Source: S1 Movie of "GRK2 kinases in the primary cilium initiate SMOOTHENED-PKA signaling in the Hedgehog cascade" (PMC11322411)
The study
The authors ask how SMO, an atypical G protein-coupled receptor, passes the Hedgehog signal into the cell. They study GRK2, a kinase that phosphorylates active receptors, and the primary cilium, using live imaging, antibodies and purified proteins.

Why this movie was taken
It was not known whether GRK2 can be found in the cilium. Cultured IMCD3 kidney cells stably express GRK2-eGFP (white), at about 24 times the endogenous GRK2 level; much of the white signal comes from the cell body. SiR-Tubulin (red) labels microtubules, both in the cilium and in the cytoplasm. Cells were kept in low serum to grow cilia, and a cilium attached to the coverslip was filmed by TIRF microscopy. Single panel, both channels merged; red and white are deliberately shifted sideways from each other, so they do not overlay exactly. One frame every 3 min, printed clock hh:mm from -00:15 to 04:03. The SMO agonist SAG21k is added at 00:00 (label "+SAG"). Scale bar 3 µm.

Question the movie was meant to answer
Where is GRK2-eGFP relative to the cilium, and does its distribution change over time after the agonist is added?

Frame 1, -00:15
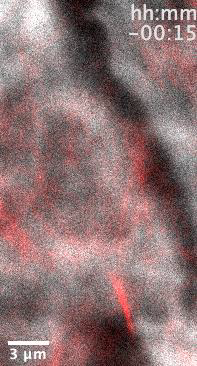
The primary cilium is the cell's Hedgehog antenna, a membrane-sheathed bundle of stable microtubules. Here SiR-Tubulin marks its axoneme as a straight rod a little over 4 µm long, pressed against the coverslip. From other work, without ligand PTCH1 keeps SMO inactive, probably by limiting its access to sterols, and little SMO builds up in the cilium. Active SMO accumulates there, and GRK2 phosphorylates its cytoplasmic tail, which lets SMO bind and restrain PKA and so frees the GLI transcription factors. SAG21k binds SMO directly and bypasses PTCH1, so the experiment tests whether GRK2 gathers in the cilium once SMO is switched on.

Fifteen minutes before agonist, the pathway should be at rest. GRK2-eGFP is spread unevenly through the cell bodies, as expected for a largely cytosolic kinase, and fades in the dark band that is probably a gap between cells or a place where they lift off the glass. Cytoplasmic microtubules give only blurred labelling. I see no distinct line of GRK2 running alongside the axoneme, where the sideways channel shift would place it. GRK2 is therefore not visibly enriched in the cilium, although the overexpressed cell-body pool could hide a small amount.

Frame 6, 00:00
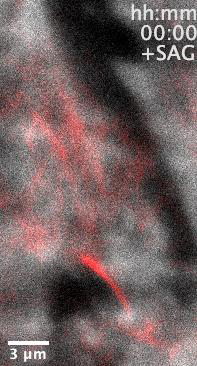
Before the agonist can act, the cilium moves and at most a trace of GRK2 lies in it. The axoneme swings from steep to oblique over several minutes and is bowed by 00:00. The end beside the cell body ends up about 2.5 µm away and the free end about 1.5 µm, so this is repositioning of a flexible rod, probably pulled by the moving cell body or pushed by neighbouring membrane.

My earlier length of just over 4 µm was probably an underestimate: about 5.5 µm was visible within one frame, too fast for likely axoneme growth, so more of the cilium probably came into the thin TIRF layer.

The GRK2-eGFP patches and cytoplasmic microtubules also rearrange, and a dark area opens beside the cilium, probably where cell body leaves the glass. Against this lower background, at -00:03, a very faint GRK2 streak runs parallel to the axoneme's upper part, about 2 µm to one side where the channel shift would put it; at 00:00 it is barely there. It could be a small resting pool of the overexpressed kinase, since soluble GRK2 may enter cilia, or slight bleed-through from the axoneme label. The bright patch near one end looks like cell-body signal. SAG21k is only now added, so this weak trace is the resting baseline.

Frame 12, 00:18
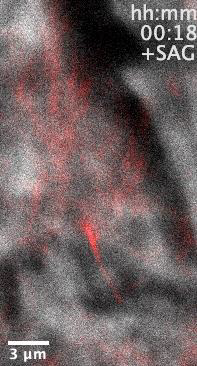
Eighteen minutes into agonist, SMO has probably begun to be activated, but GRK2-eGFP in the cilium is still no more than a trace. A hint of a line lies beside the axoneme at the channel offset at 00:03, 00:09 and 00:18, about as faint as the streak before agonist and hard to tell from cell-body texture by eye. That fits a lag: SAG21k can bind SMO within minutes, whereas active SMO takes longer to build up in the cilium; even in cells already on agonist, newly arriving SMO needed about 25 minutes to become detectable there (PMC4132089). If GRK2 is drawn there by active SMO, few docking sites may exist yet.

The cilium keeps swinging and flexing, as it did before agonist, so this motion is not evidence of signalling. Its axoneme now spans 6–7 µm, bright at one end and faint toward the other, probably because the faint part tilts out of the TIRF layer.

The GRK2 patch beside one end persists to about 00:12, then disperses while the cilium remains, supporting the earlier reading as moving cell body.

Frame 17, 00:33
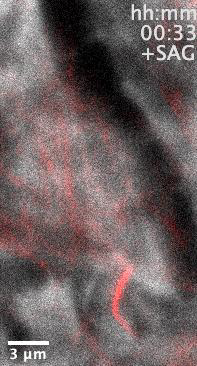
The cilium buckles under the movement of its surroundings, while a faint GRK2 trace in it becomes easier to glimpse. Its nearly straight axoneme bows by 00:24, bends sharply at 00:30 and is a gentler hook at 00:33. Its contour stays a little over 6 µm while its ends come closer together, so it bends without shortening. The end beside the microtubule-rich cell body swings about 3 µm in the one step before 00:30, then partly returns, while the far end creeps. The near end is therefore probably the base, carried by the cell body, with the far end held by adhesion or neighbouring membrane.

A thin GRK2 line follows the bowed axoneme at 00:24, over dark background, and at 00:33 a faint streak about 2 µm to one side parallels the upper limb of the hook. Sharing both the offset and the slant, it is probably ciliary, though it covers only part of the shaft and a membrane fold could mimic it. The trace is not clearly stronger than the one around the time of agonist addition, so at half an hour little GRK2 has been recruited; SMO may still be too sparse in the cilium to hold more. GRK2-eGFP cytoplasm fills in around the cilium after 00:27, probably as cell body settles onto the glass, which makes a weak ciliary pool harder to detect.

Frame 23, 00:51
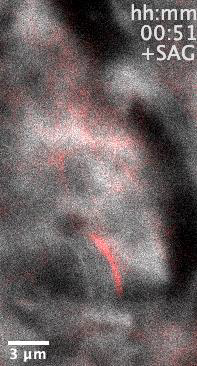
GRK2-eGFP now shows as a recognisable line in the cilium, the first clear step up after agonist. At 00:42 a faint GRK2 line about 2 µm to one side of the axoneme bends much as it does, and it persists on that side through 00:51. Its contrast with its surroundings is roughly twice that of the trace seen up to 00:39. The near-constant offset fits the deliberate channel shift, so agonist-activated SMO is probably beginning to hold GRK2 there. The line is still incomplete to the eye, and a membrane fold could contribute.

The cilium straightens by 00:39, bows again at 00:42–00:45, then straightens. Until 00:48 its far end moves little; by 00:51 the whole cilium jumps 2–3 µm toward the cell body and bows the other way, suggesting that a distal attachment slipped as the cell body pulled.

Across the dark gap, a neighbouring cell pushes out a GRK2-containing bulge from 00:45 and partly bridges it by 00:51. This brightening is cytoplasm spreading, not ciliary recruitment.

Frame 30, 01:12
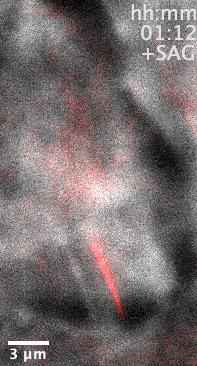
GRK2 is now most likely in the cilium, probably held there by agonist-activated SMO. A thin GRK2-eGFP line runs beside the axoneme from 00:54 through 01:12, at a nearly constant sideways offset of about 2.1 µm. It copies the cilium's movements: both are steep at 01:03, both tilt at 01:06, and both bow the same way at 01:09. A membrane fold is unlikely to follow all these changes, so the line at 00:42 was real.

The line remains faint, weakest toward the tip, and is easiest to see against darker background. Yet its contrast with its immediate surroundings is two to three times that of the trace seen from -00:03 to 00:39, including in frames with dark background then. That favours recruitment on top of a small early pool, becoming plain after roughly 40 minutes. The delay fits slow SMO build-up, although SMO is not labelled here.

The axoneme's visible length stays near 6 µm throughout these swings, so tilt in the TIRF layer hides little of it.

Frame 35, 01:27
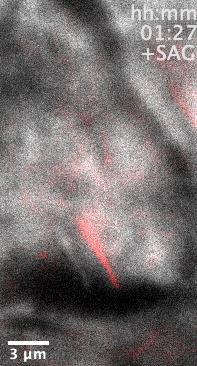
GRK2 remains in the cilium and now appears along most of its shaft, probably held there by a pool of active SMO. The thin GRK2-eGFP line is easy to follow at 01:18–01:21. It keeps pace as the cilium shifts and becomes more oblique, staying about 2 µm to one side as the channel shift predicts. Its far end stops level with the axoneme tip, so GRK2 is probably spread along the cilium rather than confined to the base or tip. At 01:27 the distal part is still faintly visible over the widened dark gap, where little cell-body GRK2 could create it. The line does not brighten across these frames, so I would call this sustained occupancy rather than measurable further accumulation.

The whole cilium moves about 2 µm toward the cell body, mostly by 01:18, base and tip alike, so the cell body is probably carrying it. Its visible length is about 6.3 µm at 01:18–01:24 and just under 6 µm at 01:27, within its earlier range.

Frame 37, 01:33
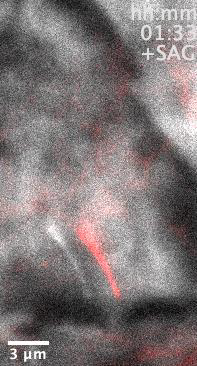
The cilium now seems to hold more GRK2, most of it near the base. The GRK2-eGFP line sharpens by 01:30, and by 01:33 its proximal 1.5 µm or so stands out above the surrounding cytoplasm, with a fainter line running on toward the tip. It keeps the 2 µm channel offset and the axoneme's slant, which strengthens the ciliary reading. The axoneme was already bright proximally at 01:27, when GRK2 there was dim, so closer contact with the glass alone is unlikely to explain the rise. Probably more active SMO is docking the kinase. The proximal excess could reflect entry from the cell body, but cytoplasm or membrane at the base could add to it, and two frames cannot establish a trend.

The tip moves almost 1 µm outward while the base stays nearly still, and visible length remains near 6 µm. GRK2-containing cytoplasm spreads beside and beyond the tip, partly bridging the dark gap, so the distal ciliary signal is harder to judge.

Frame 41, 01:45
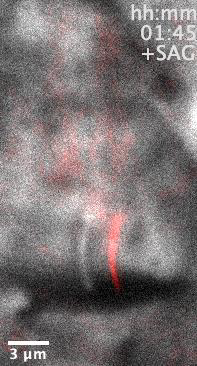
GRK2 stays in the cilium at the higher level reached at 01:30, as expected if more active SMO now docks it. In every frame to 01:45 the GRK2-eGFP line stands out from its surroundings at least half as strongly again as at 01:15–01:27, so that rise was not a two-frame flicker. By 01:36 the cytoplasm that bridged the gap beyond the tip has withdrawn, so the distal cilium lies over a nearly GRK2-free background. A faint line still runs out there almost level with the axoneme tip, which cell-body signal cannot easily explain. The line also steepens with the axoneme at 01:42 and takes on its bow at 01:45, keeping the 2 µm channel offset.

GRK2 is still weakest toward the tip. Its proximal part looks less bright from 01:36 as the cytoplasm behind it dims, and by 01:39–01:42 the middle shaft is about as strong as the base. Changing contact with the glass may alter this pattern and could contribute to the rise itself.

The cilium holds still until 01:39, then its base swings about 2 µm and the tip moves outward; by 01:45 both pull back toward the cell body. Because the two ends move together, the cell body is probably carrying the cilium, with only weak restraint at the tip.

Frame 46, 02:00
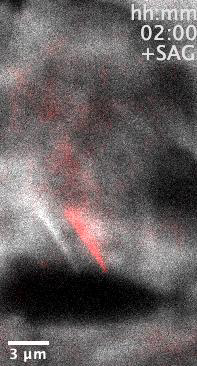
The cilium still holds GRK2, slightly more conspicuously at 02:00 than at 01:45, as expected if active SMO continues to dock the kinase. The base swings more than 3 µm sideways, almost all by 01:48, while the tip moves much less, so the cell body probably carries the base around. The GRK2-eGFP line makes the same turn in the same step and keeps its channel offset through 02:00.

GRK2 is brightest in the proximal to middle shaft in every frame here, including 02:00, but it reaches nearly to the tip at 01:51 and remains faintly visible there at 02:00. A proximal bias is therefore plausible. The axoneme also narrows and dims distally, so tilt in the TIRF layer may exaggerate it.

The dark gap widens after 01:54 as GRK2-containing cytoplasm withdraws around it. Cytoplasm beside the base also brightens, and the line dips at 01:48 before recovering, so the stronger line at 02:00 does not by itself prove further ciliary accumulation.

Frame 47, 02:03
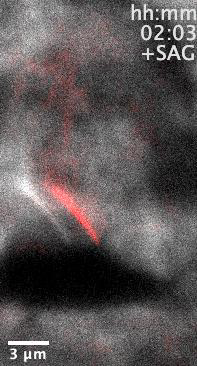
The cilium keeps its GRK2 as it is carried toward the cell body, consistent with GRK2 being docked inside it, probably on active SMO. In this single step the base moves about 2.4 µm and the tip about 2 µm. The axoneme becomes more oblique and slightly bowed, and the GRK2-eGFP line makes the same turn with its 2 µm channel offset. Both edges of the dark gap shift the same way by over 1 µm, so neighbouring cells moving together, or stage drift, could account for much of this displacement, but not for the turn and bow.

GRK2 is brightest near the base and runs on as a thin, faint line almost to the tip, over darker background. The middle shaft is dimmer than at 02:00 although the axoneme there stays bright, so tilt alone does not readily explain the proximal bias. Base cytoplasm may still add to it, and the stronger line at 02:00 does not continue as a rise.

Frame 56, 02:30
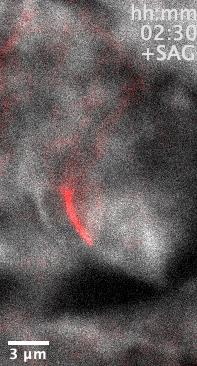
GRK2 stays in the cilium two and a half hours into agonist, with no clear further rise, as expected if active SMO keeps docking it at a roughly steady level. The axoneme swings between steep (02:09, 02:15) and oblique (02:12, 02:27), then bows the opposite way from 02:03 by 02:30. The GRK2-eGFP line repeats each turn and the bow at the 2 µm channel offset.

With the gap dark, GRK2 reaches nearly to the axoneme tip at 02:15 and 02:27. It is usually strongest in the proximal to middle shaft; at 02:15 it peaks in mid-shaft, clear of base cytoplasm, so cytoplasm alone does not make the line, but the exact peak shifts.

Between 02:27 and 02:30 GRK2-containing cytoplasm spreads into the gap beside the distal cilium. The distal GRK2 line fades into this background, so its loss need not mean GRK2 left. The visible axoneme falls from about 5.4 µm at 02:03 to about 4.7 µm by 02:12 and stays near there in most frames. Because it is shorter whether the cilium lies steep or oblique, and has been shrinking gradually since about 01:24, slight shortening is now as plausible as tilt or the base sinking out of the TIRF layer.

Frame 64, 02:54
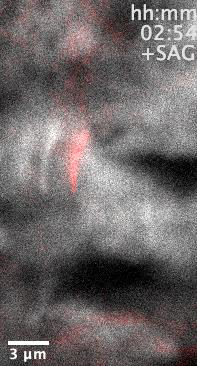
GRK2 stays in the cilium, consistent with continued docking on active SMO. Its line is readable at 02:33, faint but still traceable at 02:39–02:45 while the cell-body background is high, and distinct again by 02:48. As the axoneme goes from oblique to steep to leaning the opposite way, the line follows at about the 2 µm channel offset. Bright cytoplasm runs into its proximal part at 02:54, so I would not call the stronger signal further recruitment. A fainter, broader GRK2 streak now runs parallel to it about 1.5 µm farther from the axoneme, perhaps a membrane fold lying alongside.

The cilium shifts toward the cell body in two main moves, about 2 µm by 02:33 and a little over 2 µm between 02:45 and 02:48. Around the second, GRK2-containing cytoplasm beside it, whose outer edge had barely advanced since 02:30, spreads across the side gap. Cytoplasm from the opposite edge closes in too, probably as thin lamellae meet, and the same rearrangement may carry the cilium.

The visible axoneme stays near 4.5 µm through all these changes of slant and tapers distally, so modest shortening is more plausible, though tilt remains possible.

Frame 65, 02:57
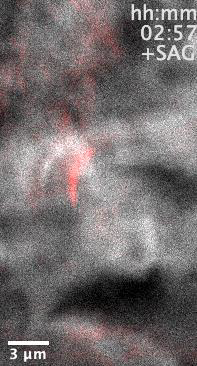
The cilium bends near its base and GRK2 bends with it, which supports GRK2 being docked inside, probably on active SMO. At 02:54 the axoneme was nearly straight. By 02:57 its proximal third turns sharply oblique while the distal part stays steep. The GRK2-eGFP line takes on a similar arc at the 2 µm channel offset and fades toward the tip. Proximally it merges with bright cytoplasm around the base, so its strength there says little about further recruitment.

The whole cilium also shifts 1–1.4 µm away from the cell body. Both edges of the dark gap beyond its tip move about 1 µm the same way, so stage drift or cells moving together could explain most of that shift, but not the bend. Contour length stays near 4.6 µm, so the axoneme flexes without further shortening.

GRK2-containing cytoplasm continues to fill the side gap, and brightens in a ridge near the edge of the distal gap, perhaps a thickened or ruffling lamella.

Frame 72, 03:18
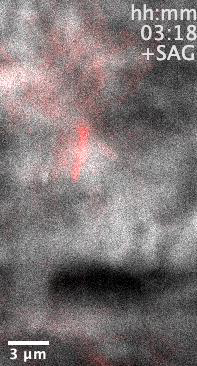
GRK2 stays in the cilium until at least 03:15, consistent with docking on active SMO, but by 03:18 it can no longer be resolved. The bend at 02:57 straightens within one step, and at 03:00 the GRK2-eGFP line is strikingly bright along the proximal half and faint distally. By 03:03 the proximal excess has faded while the line remains, so the peak is probably a change in contact with the glass or in background rather than lasting recruitment. The axoneme swings oblique by 03:09, partly rights itself at 03:12 and tilts again at 03:15, with the GRK2 line following each time. At 03:18 the cell body above the base brightens in both GRK2 and microtubules, probably as it settles onto the glass, which could mask ciliary GRK2; real loss is possible.

The cilium moves a little under 2 µm toward the cell body, mostly by 03:09. The distal gap has shifted 1 µm or less the same way by the end, so cells moving together or stage drift may explain up to half of it. Visible length falls to about 4 µm, making slow shortening more plausible. Cytoplasm fills the side gap by 03:00.

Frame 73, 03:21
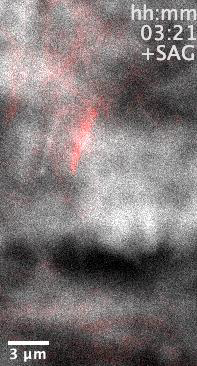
The cilium pivots at its base, and GRK2 is probably visible in it again. The base moves about 1.5 µm farther toward the cell body while the tip moves only about 0.5 µm, leaving the axoneme more oblique. A faint GRK2-eGFP line slants with it near the expected 2.2 µm offset and can be traced along much of the shaft, stronger than at 03:18, so some kinase is probably still docked there. A weaker parallel streak beside it, perhaps a membrane fold, and uneven cytoplasm keep this uncertain.

The visible axoneme is about 5 µm long again, up from about 4 µm in one step. So rapid a change must come from tilt or contact with the glass, which can therefore hide about a micrometre; it does not restore the 6 µm seen in the first hours, so slow shortening remains possible.

Both edges of the distal gap shift about 1 µm toward the cell body, so cells moving together or stage drift may contribute, but not to the pivot. On the cilium's side of the gap, GRK2-containing cytoplasm brightens behind a newly scalloped edge, probably a ruffling or thickening lamella. This is cell-body signal, not ciliary recruitment.

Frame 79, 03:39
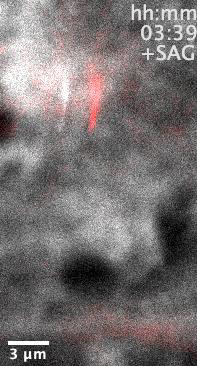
The cilium clearly still holds GRK2 more than three and a half hours into agonist, probably docked on active SMO, so its disappearance at 03:18 was more likely masking than loss. At 03:24–03:27 the GRK2-eGFP line is distinct again at the channel offset, with one or two weaker parallel neighbours, perhaps membrane folds. From 03:30 a single line rights itself with the axoneme, from oblique to almost upright by 03:39, about 2.3 µm to one side. It is strongest along the proximal half and fades distally. Nearby cell-body GRK2 also brightens, so closer contact with the glass may contribute to the stronger signal.

After dipping away at 03:24, the cilium retreats toward the cell body, ending about 3 µm from where it started. The distal gap does not follow, which argues against stage drift. Visible length is back near 4 µm by 03:24 and stays at about 4–4.5 µm without a trend.

A GRK2-containing lamella bridges part of the gap by 03:27–03:30, leaving a shrinking pocket, while cytoplasm withdraws from a second opening to one side.

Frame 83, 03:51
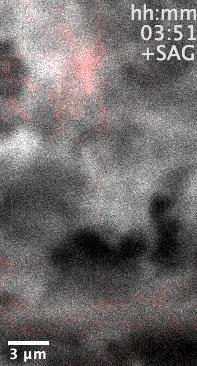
The cilium probably still holds GRK2 docked on active SMO, although by 03:51 its GRK2-eGFP can no longer be resolved. At 03:42 the proximal line merges with bright cell body, but a thin, faint continuation runs nearly level with the axoneme tip. By 03:48 the cell-body GRK2 has dimmed, yet the ciliary line stands out sharply and repeats the axoneme's new slant and bow at the channel offset, so it is not simply cytoplasmic background.

By 03:51 the axoneme is upright again, broader and blurred, with only about 3.5 µm visible, while GRK2 leaves a diffuse patch. The cilium has probably lifted from the glass or lost focus, so neither GRK2 exit nor disassembly need be invoked. It shifts over 3 µm toward the cell body in that step; gap edges and neighbouring cytoplasm move about 1.5–2 µm the same way, so drift or collective motion explains part.

The pocket I called shrinking has reopened, about 7 µm wide and two-lobed, as lamellae withdraw.

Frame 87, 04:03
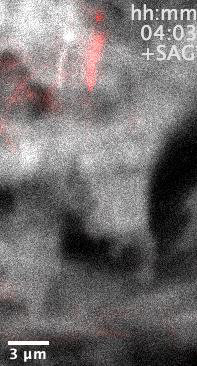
The cilium still holds GRK2 four hours into agonist, consistent with continued docking on active SMO. The blurred axoneme at 03:51 is sharp again by 03:54 and lengthens to 4–5 µm, so it had probably lifted from the glass, and neither disassembly nor GRK2 exit need have occurred. A GRK2-eGFP line emerges beside it, is distinct by 03:57, and reaches nearly to the tip through 04:03 at the 2.2 µm channel offset, repeating the axoneme's slant. The bright spot near its base at 04:03 could be local GRK2 or cytoplasm.

The cilium moves toward the cell body until 03:57, swings 2–3 µm back by 04:00, then partly retracts again. The distal gap moves oppositely at 03:54, so drift alone cannot explain this. GRK2-containing cytoplasm withdraws from the side opening, which widens steadily.

Overall, only a faint trace lay in the cilium around the time of agonist addition; a clear GRK2 line emerged at about 00:42, strengthened again at 01:30 and persisted with brief losses from view. In one overexpressing cell, without labelled SMO or an untreated control here, this supports recruitment but cannot prove its cause.

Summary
The primary cilium is the cell's Hedgehog antenna. From other work, active SMO accumulates there, and phosphorylation of its tail by GRK2 lets SMO bind and restrain PKA (PMC8096101), freeing GLI. At rest (-00:15 to 00:00), GRK2-eGFP fills the cell bodies; beside the SiR-Tubulin-labelled axoneme there is at most a faint trace, clearest at -00:03. SAG21k, which activates SMO directly, is added at 00:00, and the trace stays weak to 00:39. A recognisable GRK2 line emerges at about 00:42. By 01:12 it follows the cilium's turns and bends at the constant sideways offset set by the channel shift, and by 01:18–01:21 it covers most of the shaft. It strengthens again at 01:30, then stays at roughly that level to 04:03 apart from weak or lost moments (02:39–02:45, 03:18, 03:51) that probably reflect bright cytoplasm or lift from the glass. The likeliest explanation is slow recruitment, then sustained docking on active SMO. Meanwhile the moving cell body bends and carries the cilium.

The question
After agonist, GRK2-eGFP is found along the cilium, usually strongest in its proximal to middle part and fainter toward the tip, while much remains in the cell body. The distribution changes: the line's contrast with its surroundings is barely above background before agonist, little higher to 00:39, about two to three times higher at 00:42–01:27, and higher again by about half from 01:30. The movie answers the location clearly (01:12, 01:18–01:21, 02:00, 02:15, 03:48, 04:03) and supports a rise over time. Its size is uncertain, because cell-body background and contact with the glass vary, and the early trace could be a resting pool of overexpressed kinase or slight bleed-through. One overexpressing cell, with no untreated control or SMO label here, cannot show that SMO activation causes the change.

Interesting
1. The cilium travels with the cell body. Between 02:00 and 03:18 its base moves about 6 µm while the gap beyond its tip moves about 1 µm, so stage drift cannot explain most of it. Contact with the glass or neighbours may load the shaft, as the hook at 00:30–00:33 suggests. Confidence: high for movement, low for its cause. Test: inhibit myosin II and track base and tip against fixed beads.

2. GRK2 often fades toward the tip (02:00, 03:48). This could reflect the distribution of active SMO or entry from the base, but tilt could mimic it, and at 02:15 the peak is mid-shaft. Confidence: low to moderate. Test: normalise GRK2 to a ciliary membrane marker in 3D, label SMO, and photobleach base and tip separately.

3. Visible axoneme length stays near 6 µm to 01:24, then falls by about 1 µm per hour to about 4 µm at 03:18 and remains at about 4–4.5 µm in most later frames. So steady a decline across many orientations suggests shortening, but brief returns to 5 µm (03:21, 04:00) show that tilt or lifting hides part of it. Confidence in shortening: low to moderate. Test: 3D length measurements in many cells with agonist or vehicle.

